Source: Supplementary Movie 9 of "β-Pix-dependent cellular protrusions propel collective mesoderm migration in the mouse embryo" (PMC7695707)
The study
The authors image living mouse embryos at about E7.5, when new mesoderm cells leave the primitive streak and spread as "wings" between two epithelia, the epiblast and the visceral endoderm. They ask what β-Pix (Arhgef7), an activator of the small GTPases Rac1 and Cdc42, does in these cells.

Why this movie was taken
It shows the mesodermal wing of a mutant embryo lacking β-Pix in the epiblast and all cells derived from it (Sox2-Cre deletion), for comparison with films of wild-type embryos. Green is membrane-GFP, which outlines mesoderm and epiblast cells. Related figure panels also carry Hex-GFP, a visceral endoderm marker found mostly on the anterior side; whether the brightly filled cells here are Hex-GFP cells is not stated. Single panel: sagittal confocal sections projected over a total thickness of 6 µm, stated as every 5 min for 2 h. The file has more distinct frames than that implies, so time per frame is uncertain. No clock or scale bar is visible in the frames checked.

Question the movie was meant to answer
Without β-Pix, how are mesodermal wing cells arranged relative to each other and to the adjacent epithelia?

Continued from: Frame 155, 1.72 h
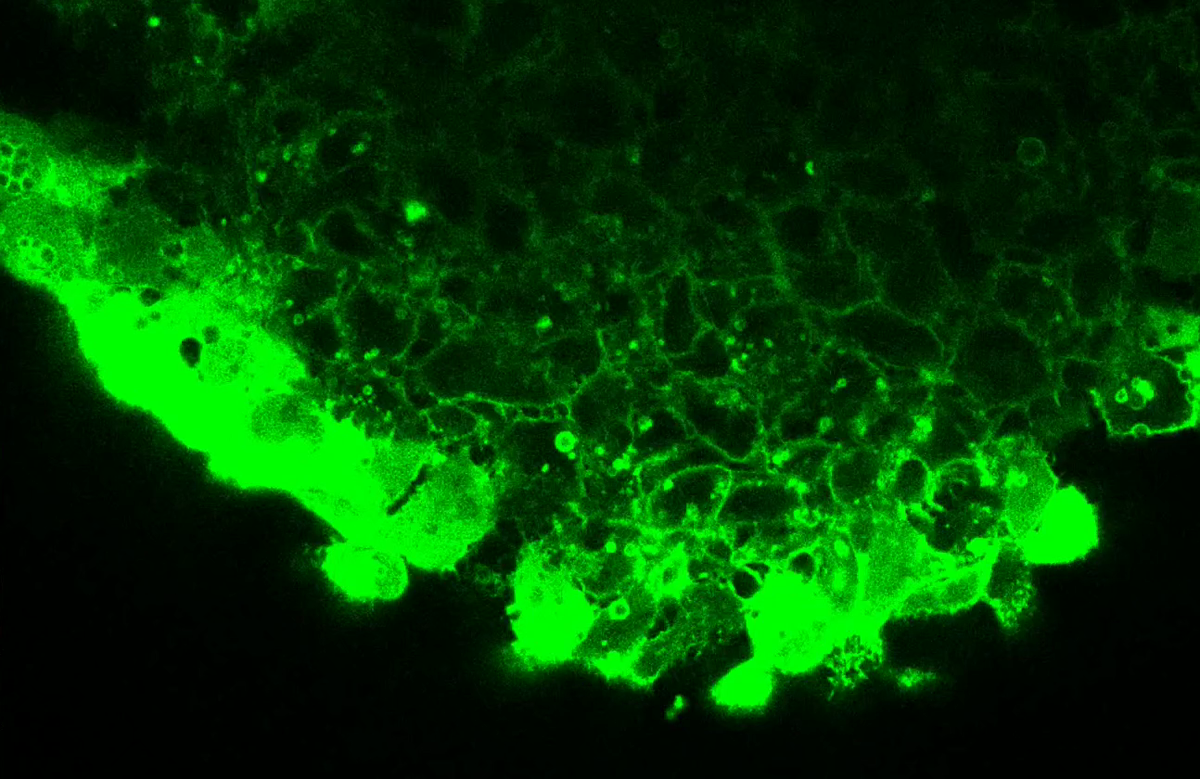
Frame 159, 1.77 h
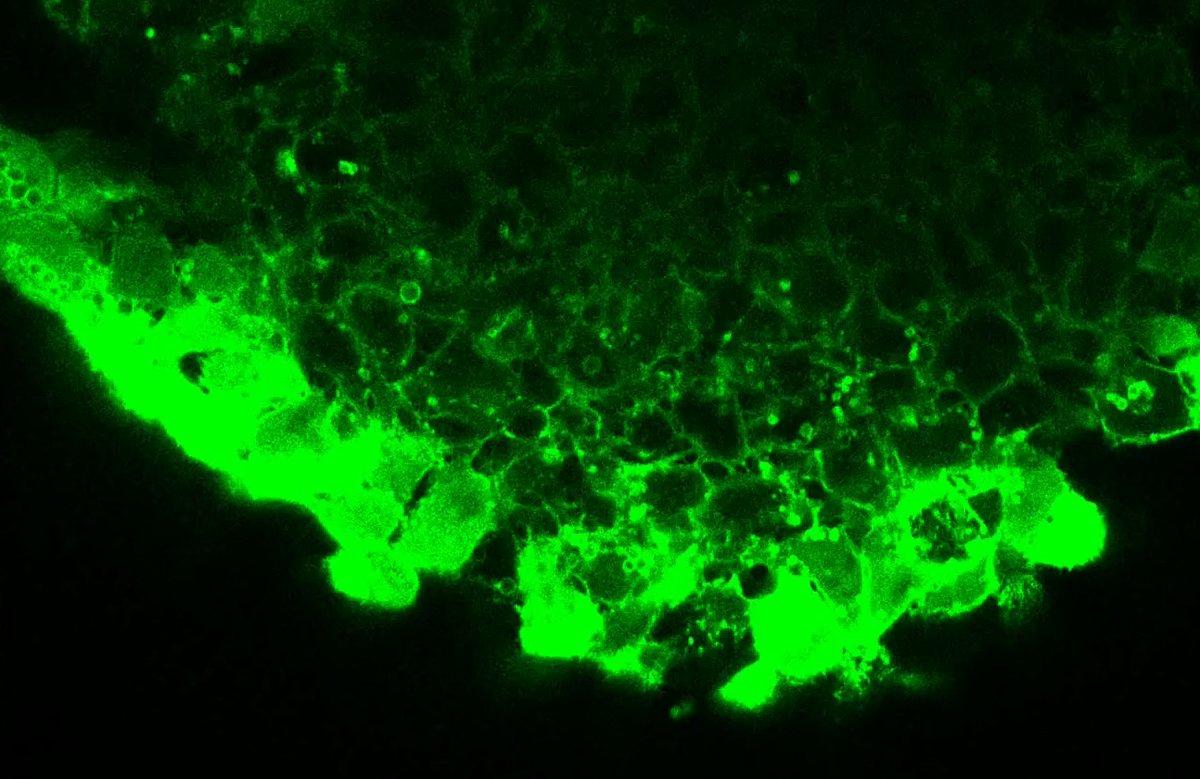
Outer cells tighten some contacts and open others while the wing and deeper tissue again shift together toward the flank with the large filled region, by about a seventh of a cell diameter relative to the outer layer, in one step. In the rounded pair, the short cleft persists, now as a slit between two straighter-edged filled cells. The small outer body broadens and sits flush against both, so my idea that it was being squeezed from the layer now looks unlikely.

Toward the opposite flank, open membrane loops give way to a compartment ringed by GFP-rich membrane and packed with fine processes. It could be a pocket between cells into which they project microvilli or filopodia, or a fringed surface cut obliquely. Beside the central filled cell, one round pocket persists while a dim patch breaks into speckles, as expected if its surface left the section.

Inward, two rounded wing cells remain side by side for a second acquisition. The bridged paired membranes are replaced by small rounded profiles, but the deeper outlines change too, so focus shift probably contributes.

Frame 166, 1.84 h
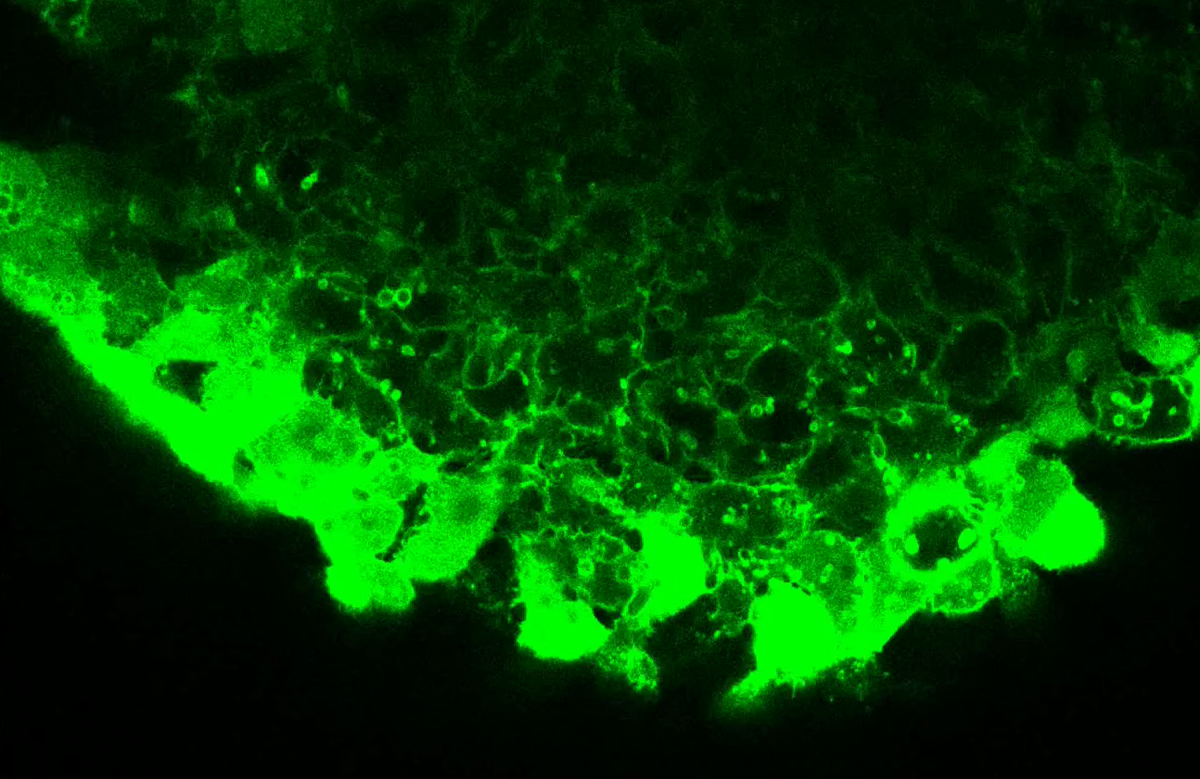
Outer cells open some gaps and bridge others around the still-crowded mutant wing, in one step with little movement between wing and outer layer. The compartment packed with fine processes now has a dark interior, short projections along part of its rim and two rounded bodies inside. That fits a pocket lined by microvilli or blebs, now cut through its middle, better than an obliquely cut outer surface, though a large vacuole remains possible. Beside it, a filled extension now nearly links the outer cells to the vacuole-bearing cell on that flank, by spreading or by entering focus.

In the rounded pair, the slit becomes ragged, with fine processes along its edges, so that contact is loosening again without separating. The dark space within the large filled region also widens.

Inward, the two rounded wing cells that lay side by side are no longer recognizable; vesicles and irregular membranes replace them. A deeper round cell keeps its outline, so reshaping is uneven, but focus shift probably contributes.

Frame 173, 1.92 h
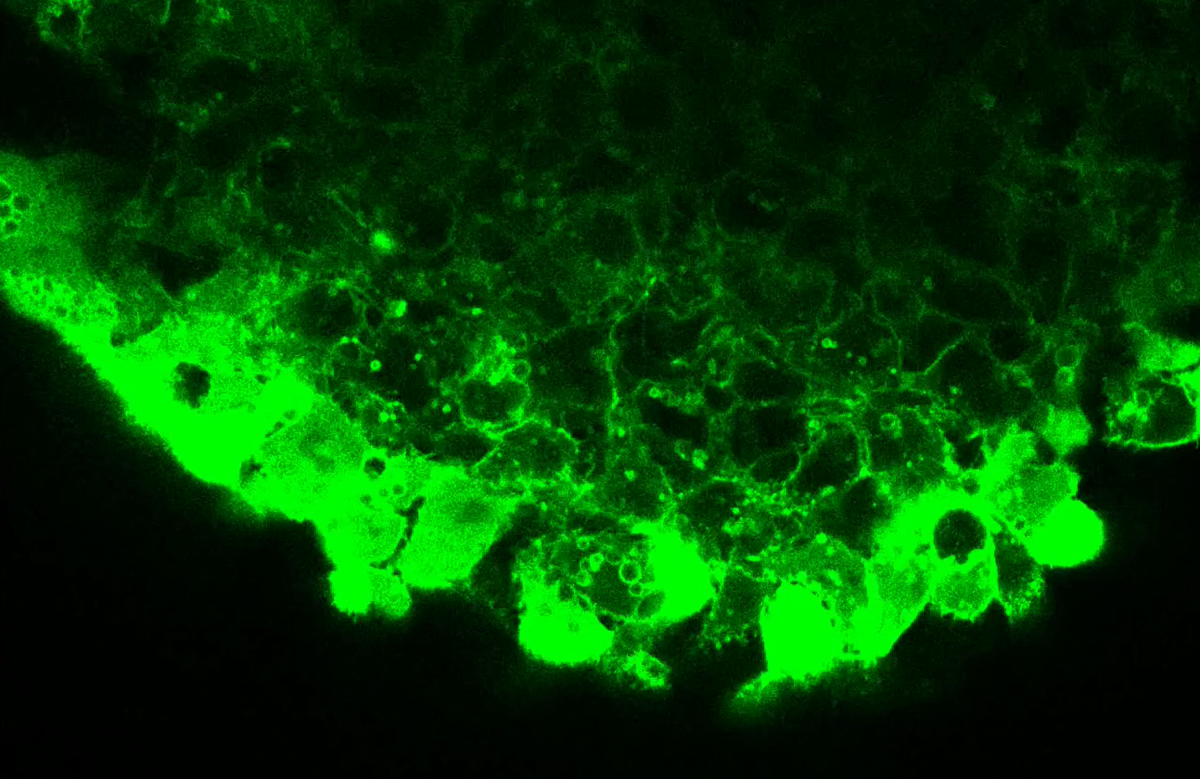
Outer cells round up and partly let go of one neighbour while the wing and deeper tissue again shift together toward the flank with the large filled region, by about a seventh of a cell diameter relative to the outer layer, in one step. The compartment that held two rounded bodies is now smaller, rounder and smoother, with only a few projections left on one side. That shape fits a large vacuole or an enclosed lumen as well as the pocket I preferred last time, but a single section cannot show whether it is sealed. The dark space in the large filled region also becomes small and round, and ring-like vacuoles stand out in the central outer cell, which again fits endoderm.

The filled extension no longer reaches the vacuole-bearing cell at the flank, so that link was brief, whereas the slit in the rounded pair narrows without sealing.

Inward, a deep round outline gives way to angular wing cells with straighter borders, some paired. They may be packing more tightly, but focus shift probably contributes.

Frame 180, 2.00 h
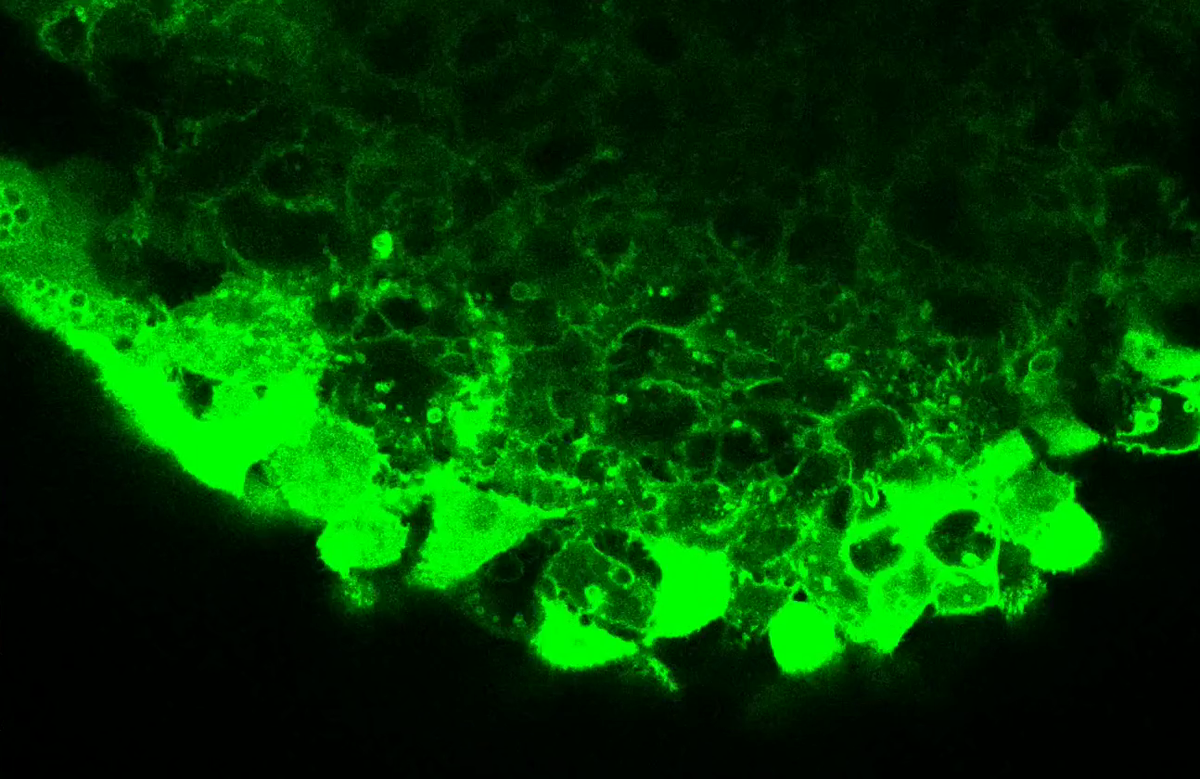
Outer cells release one contact and stretch toward others while the mutant wing stays crowded, again in one step; too few wing profiles survive it to judge their direction. In the rounded pair, the slit opens into a wide cleft, and the larger filled cell becomes triangular, its tip drawn out along the wing edge toward the central vacuole-bearing cell. Spreading or tension could do this. The weakly outlined cell between them is now wider and clearer, with its own outer membrane and vesicles, so the wing is still covered there. A dark crescent separates the central cell from its filled neighbour, and fewer ring-like vacuoles are visible.

Toward the far flank, the round compartment is larger and less regular, with a second beside it, so its rounding was brief. A filled extension again almost reaches the flank cell.

Inward, angular wing cells give way to elongated profiles, long thin processes and vesicles, with focus shift probably contributing. Across the movie, dense, uneven packing persists, and no continuous empty band opens between the wing and either neighbouring layer. In wild-type films from the same study, dark spaces crossed by thin processes lie beside the mesoderm, so this crowding fits an effect of β-Pix loss, though one embryo cannot prove it.

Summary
Mesoderm normally spreads between the epiblast and visceral endoderm by extending protrusions while making and releasing contacts. β-Pix supports this by activating Rac1 and Cdc42. Here, the epiblast-derived cells lacking it form a crowded, irregular population. At 0.00 h, large rounded cells lie beside narrow ones, among vesicles and thin processes. By 0.36 h a dark area near the surface leads outside between two fringed outer cells, probably a local break in the labelled outer layer; it is gone by 0.44 h. Around 0.86 h the round cells behind that layer give way to vesicles and fragments, but packed cells return by 1.14 h, so lasting dispersal is unlikely.

Outer cells make and lose contacts throughout. From about 1.2 h a cleft opens to the outside, and at 2.00 h two filled cells are parted while one stretches along the wing. Mostly after 1.14 h, the wing and deeper tissue together slide toward the large filled flank relative to the outer layer. Over the movie this adds up to roughly one and a half cell diameters. The wing shows no clear direction of its own relative to the deeper tissue. The film holds 25 acquisitions, as expected for one every 5 min, so apparent stillness comes from held frames. Focus shifts probably explain many changes in deep profiles, so migration speed and neighbour exchange remain unresolved.

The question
The movie largely answers this for the outer side. Mutant wing cells are densely but unevenly packed: some press together, while others are separated by paired membranes, small pockets or thin processes (0.00, 1.14 and 1.66 h). Toward the outer layer, wing cells are apposed in places and meet through short processes or small pockets in others, and these contacts change (0.51, 0.60, 1.72 and 2.00 h). No continuous space separates the two. In wild-type films from the same study, dark spaces crossed by thin processes lie between mesoderm and endoderm, and in transverse view also between mesoderm and epiblast. The authors describe this space as absent in the mutant, and the film fits that, apart from local clefts. The epiblast side is dim, but no continuous clear band appears there either. The outer cells' identity remains uncertain, and one mutant embryo viewed without an exactly matched control cannot prove that β-Pix loss is the cause.

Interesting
Some outer cells contain ring-like vacuoles (0.36, 1.66 and 2.00 h). They may reflect visceral endoderm endocytosis; I am moderately confident in the vacuoles, less in cell identity, because large apical vacuoles are best known in the extraembryonic visceral endoderm (PMC6629654). Dextran uptake with a visceral endoderm marker would test this. Membrane-GFP-outlined outer cells could instead be epiblast-derived definitive endoderm, which can also express a Hex reporter (PMC5450328); lineage tracing would distinguish them. A weakly outlined cell spans one gap between filled cells from about 1.2 h to the end, so apparently bare wing can be covered.

Small vesicles persist among wing cells from 0.00 to 2.00 h. They could be shed membrane, cut protrusions or apoptotic debris. Their presence is clear, their origin is not. Cleaved caspase-3 staining and three-dimensional imaging against wild-type littermates would help.

The sliding between the outer layer and the tissue beneath it is stronger than in-plane embryo rotation alone would give. Endoderm may be slipping over the wing, or focus drift through slanted cells may mimic this. The filled flank also moves closer to the central outer cells. My confidence in a biological cause is low. Tracking nuclei in drift-corrected volumes with a separate Hex reporter would test it.

